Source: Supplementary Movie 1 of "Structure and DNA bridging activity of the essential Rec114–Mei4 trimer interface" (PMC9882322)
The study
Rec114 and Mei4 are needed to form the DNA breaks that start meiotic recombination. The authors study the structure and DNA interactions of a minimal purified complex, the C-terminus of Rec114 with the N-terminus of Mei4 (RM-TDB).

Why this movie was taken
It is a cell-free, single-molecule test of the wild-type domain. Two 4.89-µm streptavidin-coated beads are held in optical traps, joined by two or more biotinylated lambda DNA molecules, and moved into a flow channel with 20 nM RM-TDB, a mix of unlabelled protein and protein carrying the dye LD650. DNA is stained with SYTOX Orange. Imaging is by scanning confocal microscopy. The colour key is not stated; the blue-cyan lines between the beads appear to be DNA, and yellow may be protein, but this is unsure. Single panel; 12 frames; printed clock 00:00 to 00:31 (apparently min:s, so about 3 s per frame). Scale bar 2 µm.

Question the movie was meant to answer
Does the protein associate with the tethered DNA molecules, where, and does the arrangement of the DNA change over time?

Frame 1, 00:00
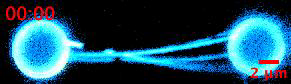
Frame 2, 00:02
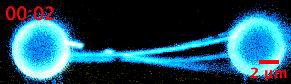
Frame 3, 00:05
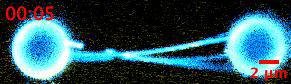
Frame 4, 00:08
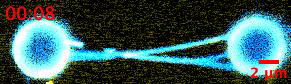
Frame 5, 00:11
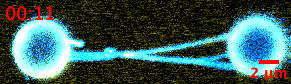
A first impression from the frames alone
Lower duplexes pair quickly while protein in solution is still rising. Seen in frames: two separate, partly diffuse strands become one narrow band, with the split moving roughly 3.4 µm toward the bead from 00:02 to 00:08 (measured earlier in the notes). Much of the change happens at or before 00:05, when the solution signal is still well below its later level. Inference: bridging may be high-affinity or cooperative and need few proteins, or the closure may be triggered by the buffer change and not by protein.

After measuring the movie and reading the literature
DNA strands zip together as protein arrives
In one movie, two DNA molecules held between beads zip together within about six seconds of a meiotic protein flowing in; the authors already show this event, and the movie cannot tell how little protein is enough.

What the movie cannot test comes first. There is no matched tether pair entering protein-free buffer, and no binding mutant. The reader's inference, high affinity or few proteins versus a buffer trigger, therefore cannot be settled here.

What is seen is one event in one bead pair. Two lower duplexes, separate and fluctuating, become one narrow bundle in frames 2-4. The fork moves 33 pixels, 3.3-3.7 µm, while the beads stay within 0.3 pixel. Closure is 0.49 complete at 00:05 and 0.93 at 00:08.

I corrected the solution signal for raster timing: 0.34 of plateau at frame 3 and 0.58 at frame 4. The DNA seems to lead modestly. But the early background lies at the display floor, and separated anchors set a geometric end point. Closure finishing first does not measure affinity.

My first measurement of bound protein was flawed. Bright DNA turns white in this colour table, so bundling alone raises the red signal. With correction, protein on the bundle still rises by frame 4, but I no longer claim that it rises in exact step. Later in the movie the visible track and the fork do not correlate, and the track falls short by 10 and 15 pixels in frames 9 and 12. The firmer evidence that forks lie at track ends is the authors' split-channel Fig. 5b, at two times.

The other movies support bridging indirectly. In media-3, 2 of 2 upper-tether arms gain strong protein signal at steady background; the single tether stays largely low, with one outlying frame on one arm. In media-4 one bundle widens at 29 of 29 positions as its protein falls in a protein-free channel. None of four shows a protein front arriving.

Bridging that zips outwards from aligned DNA remains the best cause, at about 85%. Flow or buffer alone is about 12%: all strands tighten together, and at frame 3 DNA at x 175-190 has narrowed with no measurable protein. Sparse bridges, unlabelled protein or simple constraint from the closed part could also do that.

The paper already reports this event and infers cooperative, mutual reinforcement. The journal version adds 8 of 10 trials. Only the timing against arriving protein is unplotted, and here it is one display-limited event. Raw photon counts, faster scans and the protein-free entry would decide.

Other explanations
1. Buffer change or flow start alone: about 12%. For: flow is turned on to visualise binding; trunk and upper strand tighten in the same frames; narrowing precedes measurable protein at x 175-190. Against: split-channel Fig. 5b, stationary beads, and media-4 opening in protein-free buffer. Media-4 starts from a bundle, so it is not the matched control. A partial contribution is quite possible.
2. Few proteins needed (high affinity or sparse bridges), as an addition to the best explanation: about 15%. For: index 0.49 with solution at 0.34, and narrowing ahead of visible protein. Against or neutral: display floor hides low signal; unlabelled protein is present; constraint from the closed part explains the narrowing; labelled protein has apparent Kd about 90 nM and release 0.034 per s.
3. Display or scan artefact as the cause of the DNA change: under 3%. It did, however, inflate my first protein numbers.

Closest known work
Nearest: PMC9882322 (source, opened): the same movie, event and cooperative bridging explanation. PMC10393192 (journal version, passages opened): same, adding 8 of 10 trials. Left as new: only the timing of the fork against rising solution signal, in one event, with a display-limited reading.
PMC13168374 (ComEA, passages opened): a bridging protein that condenses DNA and makes force at lower concentration; different protein, loops within one DNA, not two tethers zipping.
PMC5681504 (H-NS, abstract opening only): strength and kinetics of bridges between duplexes by AFM pulling; not opened further.

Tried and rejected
Bound-protein fractions of 0.31 and 1.02, and 'in step with closure': withdrawn, because the colour table leaks DNA brightness into red. 'Track travels with fork' as my own measurement: withdrawn beyond frames 3-5 (Spearman 0.14). First media-4 protein measurement missed the DNA row and is void; repeated on the right row. Bead motion: 0.3 px or less; a left-edge threshold shift of 2-3 px was not confirmed by registration. Media-3 single-tether outliers: one frame at 132 on one arm and bead or neighbour overlap values up to 154; not resolved. Strict correction gives negative values on the open arms, so it over-corrects there and its zero is not absolute. Late drop of uncorrected red on the lower bundle to 0.65 in frame 12 not pursued. Solution fraction as concentration: rejected for the display floor.

